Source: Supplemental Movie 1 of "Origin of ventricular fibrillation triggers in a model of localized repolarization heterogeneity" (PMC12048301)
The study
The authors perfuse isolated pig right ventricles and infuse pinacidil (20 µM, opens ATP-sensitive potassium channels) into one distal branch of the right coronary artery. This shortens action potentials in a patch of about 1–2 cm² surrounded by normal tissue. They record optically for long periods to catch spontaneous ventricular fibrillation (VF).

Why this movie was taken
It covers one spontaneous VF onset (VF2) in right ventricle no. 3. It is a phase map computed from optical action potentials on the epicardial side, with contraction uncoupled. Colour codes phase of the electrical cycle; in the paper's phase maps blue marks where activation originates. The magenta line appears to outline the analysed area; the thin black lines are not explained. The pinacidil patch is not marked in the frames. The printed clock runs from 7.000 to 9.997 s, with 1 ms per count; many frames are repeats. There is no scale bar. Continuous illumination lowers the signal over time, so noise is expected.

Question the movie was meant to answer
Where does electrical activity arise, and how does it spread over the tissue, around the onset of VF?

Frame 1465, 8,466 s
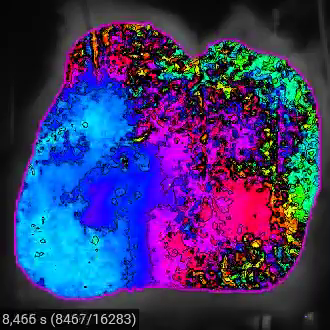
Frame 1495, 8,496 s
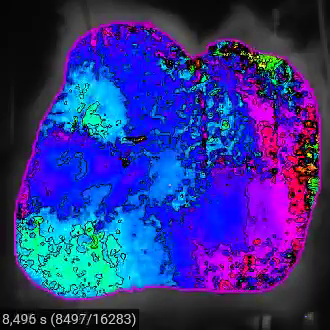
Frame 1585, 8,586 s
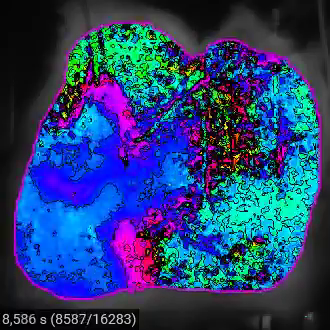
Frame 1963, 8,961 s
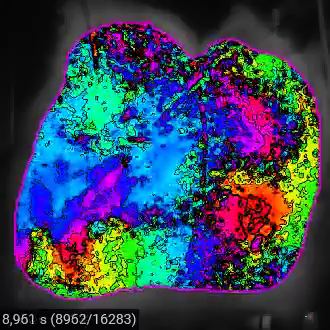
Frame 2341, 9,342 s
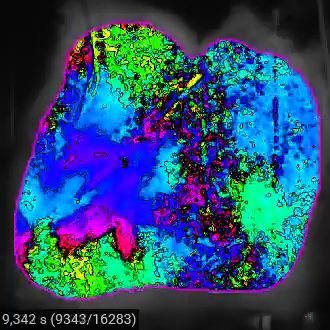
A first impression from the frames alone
The band's doubled rate may be two passive pickups per cycle, one from each neighbour, rather than a faster source. The notes measure band swings about every 60 ms, flank beats about every 115-150 ms, and an upper-lower flank offset of 40-65 ms from about 9.0 s. That offset is about half the flank cycle. Cells in the band, loaded by open ATP-sensitive potassium channels, could therefore be pulled up electrotonically first by one flank and then by the other, giving two small swings per cycle with no fast driver. The partial phase excursions fit this. It competes directly with the reading that the band is the driver and only every second wave escapes. Before about 8.5 s the flanks beat more nearly together, so the far half (activating roughly 50-70 ms later) or deeper layers would have to supply the second swing. That is the weak point of the idea.

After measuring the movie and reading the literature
Fast swings in drug-treated patch: probably not echoes
In two recorded onsets of fibrillation in one pig right ventricle, the drug-treated patch swings about twice as fast as the muscle around it, and the timing and published voltage traces fit active firing better than passive echoes of its two neighbours, although the direct upstroke test could not be run.

Could not be tested: voltage upstrokes across the band, because the movies hold only phase. A test of whether each flank beat follows a band swing did not reach significance. The mechanism below is therefore inferred.

The claim was that a drug-treated band only seems to beat at double rate because its two neighbours tug it passively in turn.

The doubled rate is there in the core. In VF2 it is 15-17.4 Hz in 11 of 14 windows from two core boxes, while the flanks run at 6-8 Hz. It is not everywhere: the lower edge keeps flank-like rates in 5 of 7 windows. VF6, in the same ventricle, repeats the fast band (15 of 24 windows at or above 15 Hz). That makes 2 of 2 onsets, one heart.

Passive pickup predicts spacing that follows the delay between the flanks. That delay drifts from about 0.14-0.25 to 0.7 of a cycle. When it was short, 3 of 5 boxes kept near-even 50-70 ms intervals; two were irregular. While it moved in mid-window, all five kept medians of 57-65 ms. In 0 of 5 boxes did swings follow flank beats more than shuffled trains did, though two boxes reached the limit, and the simulated control (92%) is optimistic. Other hints favour pickup: weak negative interval correlations in 3 of 6 boxes, nominal second-harmonic locking in a few of 24 tests, and one VF6 box where the flank leads by about 15 ms.

The published voltage adds weight, from one site per onset. In VF2 the patch fires at 110, 88, then about 60 ms with rises faster than falls, shrinking to about 24% of paced height (last swing 13%) and later recovering to 25-65% (by eye). VF6 swings are about 30-75%. Full phase rotations clearly beyond the flank rate occur in 3 of 5 VF6 boxes.

Flank waves mostly leave the band: the near row leads the far row in 11 of 13 lower and 9 of 13 upper beats. The band is about 2 cm across (inferred), beyond passive spread (established knowledge).

I put active firing in the core at 0.75 and two-sided pickup there at 0.08. Driver or follower is open: coherence falls with distance. Near the borders, pickup or filter blur remains plausible, and deeper layers are untested.

The paper plots these traces without discussing the rates in the parts read; Figs 1, 3, 6 and S2 were not opened. The nearest other paper opened, PMC4222598, already links open KATP channels to faster VF. What remains is a local case and a mostly negative test.

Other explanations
(a) Two passive pickups per cycle (the reader's idea), about 0.08 for the core. For: ratio near 2; partial loops in VF2; second-harmonic R2 0.31-0.46, p 0.012-0.017, in 3 of 24 uncorrected tests, with p 0.039 in a fourth; the weak negative serial correlations and the VF6 box with the flank leading. Against: points 1-4. At the lower edge, where the flank rate dominates the spectrum in most windows, electrotonic pickup or blur from the authors' 3 mm spatial filter is quite possible.
(b) Band as sole driver with 2:1 exit block, about 0.3. For: faster core; outward fronts in 11/13 and 9/13 flank beats. Against: flank beats are matched to lower-edge band swings at 0.77, just equal to the shuffled 95th percentile; swing coherence falls to 0.44 at 40 px and 0.25 at 60 px, so not one source.
(c) Fast, actively firing patch that shares wavelets with its surroundings and is not a master source, about 0.45. Fits the low long-range coherence and the poor locking in both directions.
(d) Phase-map artefact, about 0.05 for the rate. Explains the partial loops: swings ride at mid-voltage (Fig 2B), so the phase does not circle its origin (inference). Does not explain the rate seen in voltage.
(e) Deeper layers or the far surface supplying every second swing, about 0.12; untested, since no endocardial movie is given.

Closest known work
PMC12048301 (source; opened in parts): same recording, patch voltage plotted; no rate analysis found in the parts read.
PMC4222598 (nearest other paper, opened at passages): human VF model. Same: opening KATP channels raises VF frequency, and KATP heterogeneity can give a transmural frequency gradient. Differs: global or transmural, not a small epicardial patch at spontaneous onset. It cites Quintanilla 2013 (KATP opening accelerates rotors in swine VF) and Uchida 1999, which I did not open; a search for the former failed.
PMC3826179 (Boyle 2013): unavailable, known only from that reference list.
PMC4886689: search listing only, electrotonic conduction across scar.
Left as new: only that a local patch runs at about twice its neighbours' rate in 2 of 2 onsets of one heart, and the negative test of two-sided pickup. Ten searches gave no paper on a doubled rate from two passive pickups.

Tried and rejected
First-harmonic locking of swings to either flank: none significant in 12 tests; second harmonic nominal in a few, uncorrected. First upper-flank detector missed beats between 8.1 and 9.1 s; redone. Flank beats following band-edge swings: not significant in VF2 (0.77 vs 0.77); in VF6 the lower edge gave 0.62, below the shuffled median of 0.69. Its adjacent-band control only reached the limit (0.81 vs 0.81), so that test is weak, while the flank-to-flank control worked (1.0 vs 0.75). The 92% simulated control in a check assumes near-perfect detection and did not pass through the phase detector, so it overstates the power. One-way propagation across the whole band: rejected. 'Many full rotations in VF6' narrowed: from 1.3 s, 3 of 5 band boxes make 18.9-20.6 rotations, more than the 13-14 flank beats, but the others make 13.2 and 15.1, hardly more; swings number 26-34, so many are incomplete there too. Figure values were read by eye.

